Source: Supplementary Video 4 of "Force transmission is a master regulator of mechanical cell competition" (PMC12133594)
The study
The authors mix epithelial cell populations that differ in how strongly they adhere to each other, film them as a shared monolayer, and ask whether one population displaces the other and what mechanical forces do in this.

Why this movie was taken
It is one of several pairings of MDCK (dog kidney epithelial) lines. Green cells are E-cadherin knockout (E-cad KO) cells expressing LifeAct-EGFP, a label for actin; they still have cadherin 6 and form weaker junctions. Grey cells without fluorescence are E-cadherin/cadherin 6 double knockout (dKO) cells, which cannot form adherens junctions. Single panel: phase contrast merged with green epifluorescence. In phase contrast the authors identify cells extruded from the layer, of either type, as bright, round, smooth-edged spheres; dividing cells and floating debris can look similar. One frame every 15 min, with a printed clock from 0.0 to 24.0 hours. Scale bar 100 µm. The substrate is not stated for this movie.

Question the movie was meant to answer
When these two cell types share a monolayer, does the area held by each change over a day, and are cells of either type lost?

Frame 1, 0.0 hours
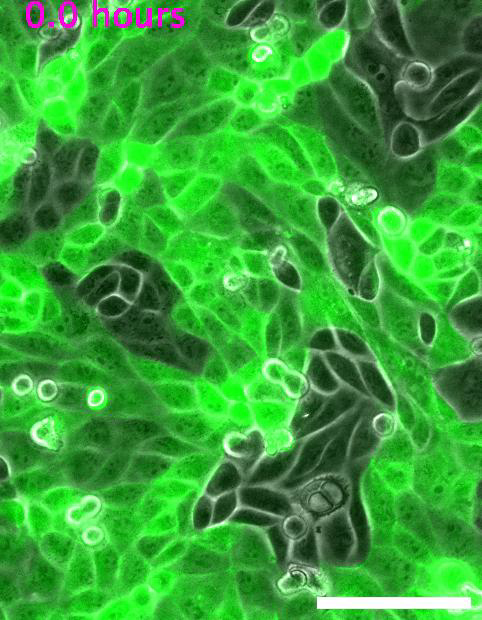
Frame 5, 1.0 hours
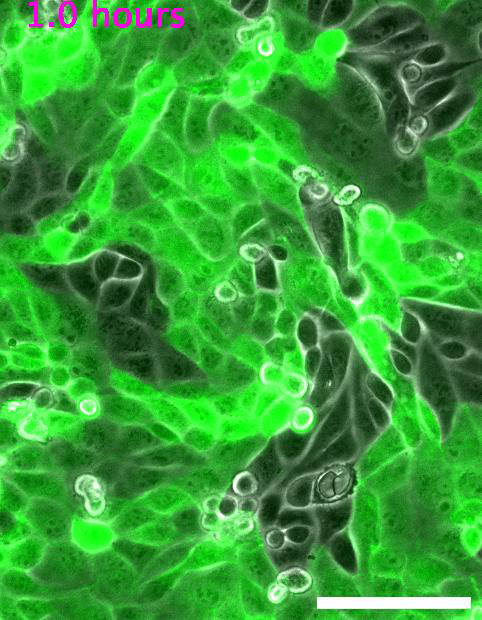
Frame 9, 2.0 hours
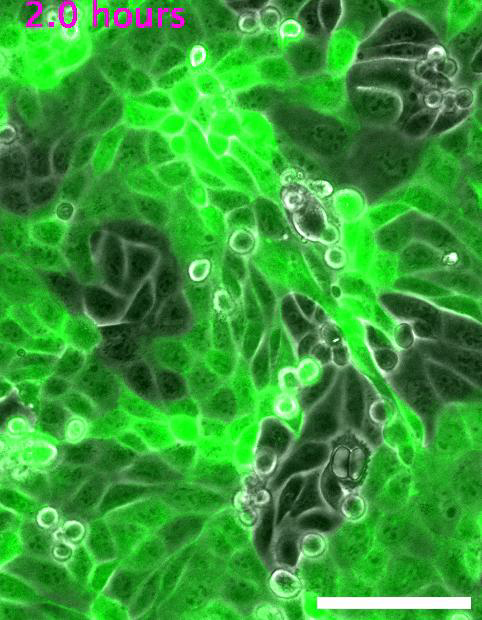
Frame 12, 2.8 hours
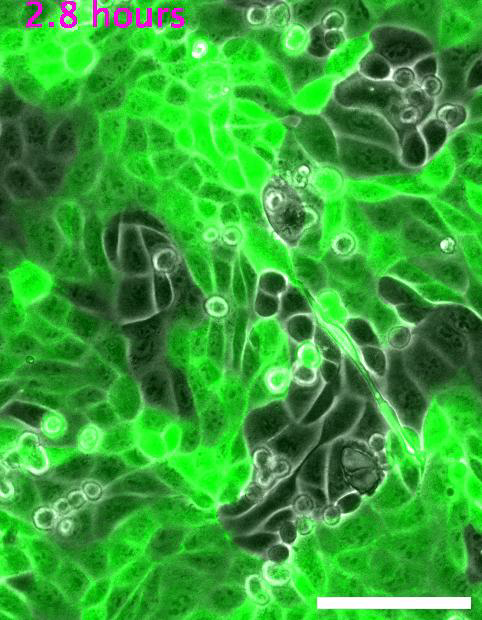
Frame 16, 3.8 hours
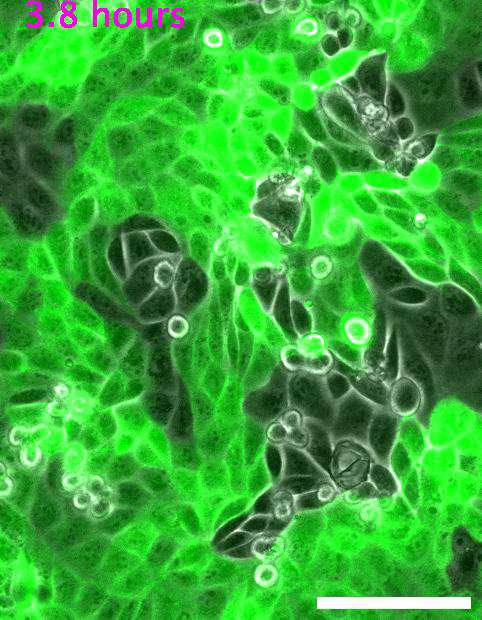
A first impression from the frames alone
Long-lived partitioned, serrated-edged body in dKO cells resembles a cell-in-cell structure. Seen: from 0.0 hours an oval body with a ragged, toothed margin and an internal seam sits among flat dKO cells. The seam changes from straight to curved by 3.2-4.0 hours. The body is still recognisable at 4.8 hours, and a similar round, nested-looking body lies in the granular mass at 5.2-6.0 hours. The notes never mention it. Several hours is long for an ordinary division. Inference: one cell inside or beneath another, a pair of daughters unable to separate, or a vacuolated or binucleate cell. Established: classical entosis in epithelial cells depends on cadherin adhesion, so a true cell-in-cell event between cells lacking E-cadherin and cadherin 6 would be unexpected and would suggest another adhesion or an engulfment route. It also sits where the later collapse becomes granular, so it may be a weak point.

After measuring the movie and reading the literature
Two-chambered, spiky-edged body among non-adhesive cells
One patch of kidney cells lacking adhesion proteins holds a single long-lived body with two smooth chambers and a spiky rim, and this unlabelled film cannot tell whether it is fluid-filled compartments, two cells side by side, or one cell inside another.

What would decide this, a z-stack with membrane and nuclear labels or a filmed origin, does not exist here. The report therefore confirms one object (1 body, 1 movie) and leaves its identity open.

Seen: in the lower dKO island an oval body is already present at 0.0 h, with two smooth halves, a seam, a shared dark ring and a toothed outer margin. It moves and deforms with its neighbours, is followed in every frame to 4.5 h and less clearly to 5.5 h. The seam is dark and straight, then kinked, then bright at 4.0-4.5 h. Seven hand outlines go from 381 to about 540 um2, with most growth between 2 and 2.75 h. At 5.0-5.5 h it turns granular and divides; one smooth sac, probably one of its chambers, stretches inside the mass to 8.25 h, a link made by eye.

Inferred: its halves show dKO-level green signal (28-41, 38 of 40 measurements, against 133-155 in green cells), so they hold nothing that still carries the label. The smooth, featureless chambers, the enlargement and the persistent sac suggest fluid-filled vacuoles or a trapped lumen (about 45%). Measurements against this: chamber outlines leaked; core brightness overlaps rounded-cell centres; only 5 of 9 rounded cells showed the clearly opposite pattern; at frame 9 the core was darker than the ring; and the bright seam fits two side-by-side cells (about 28%). Engulfment is about 20%, supported by the common ring in an apparently single-cell outline.

The premise that entosis would be unexpected without cadherins is sound for tumour lines (PMC4648412), though junction-independent phagocytosis is allowed, and dividing adherent cells can enter neighbours after Cdc42 loss (PMC5505699). One unlabelled body does not challenge this. That it marks a weak point is untested; other islands turn granular without a recognised body.

None of the four other movies contains dKO cells, so repetition cannot be tested; none showed an equivalent in sampled frames, and the automated search found the known body in only 1 of 6 frames. The paper uses this pairing for area and stress (Fig. 1d, 1i), and the searched text and supplement mention no such body. The next step is to count such bodies in pure dKO layers with membrane and apical labels.

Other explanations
1. Two cells side by side (unseparated daughters, or a binucleate cell), raised or wedged among neighbours: about 28%. For: equal halves, mid-line seam, bright seam at 4.0-4.5 h, overlap of brightness with rounded cells. Against: a shared ring and featureless halves. Division not seen.
2. Cell-in-cell: about 20%. For: common ring within an apparent single-cell outline in frames 1 and 4-10; 4.5 h persistence; later granulation. Against: no entry seen, no visible nucleus, and entosis normally needs adherens junctions (PMC4648412), although junction-independent phagocytosis is allowed there. The green signal argues only against contents that still carry LifeAct-EGFP; it does not exclude a dKO inner cell, or a green cell whose label had been degraded.
3. Debris or a dead shell on the layer: about 7%. Against: it moves and deforms with the dKO cells around it.
4. Video artefact: very unlikely; consistent over 19 frames while neighbours look normal.
'Weak point' idea: untested as cause (1 body, 1 island). Against it: other islands also become granular without a recognised body.

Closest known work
Nearest opened: PMC4648412 (passages). Tumour cells lacking E-/P-cadherin or alpha-catenin form few entotic cell-in-cell structures; nectin/afadin and phagocytosis are proposed as other routes. Same: junction-poor epithelial-derived cells. Differs: human tumour lines, cells kept in suspension. What would be left as new is a cell-in-cell event in an adherent MDCK layer without E-cadherin and cadherin 6, which is not shown here.
PMC5505699 (passages): mitotic entosis in adherent 16HBE epithelium, inner cells dying in a LAMP1/LC3-positive vacuole. Differs: Cdc42 depletion.
PMC9753465 (abstract only): E-cadherin localises apical initiation in mouse stem-cell cavities; relevant only to the lumen reading.
Not found: a paper on vacuolar apical compartments in MDCK or on the dKO line.

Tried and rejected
Watershed areas and polar ring tracing leaked and were replaced by hand ellipses in 7 frames. Template matching recovered 1 of 6 and was dropped. Phase brightness as a fluid test: inconclusive. Other candidate bodies by eye: a large rounded cell at upper right, ordinary outlined clusters at left, a mass that re-spread as a flat granular cell, two green cells in Video 3, flat cells with a visible nuclear region in Video 2.

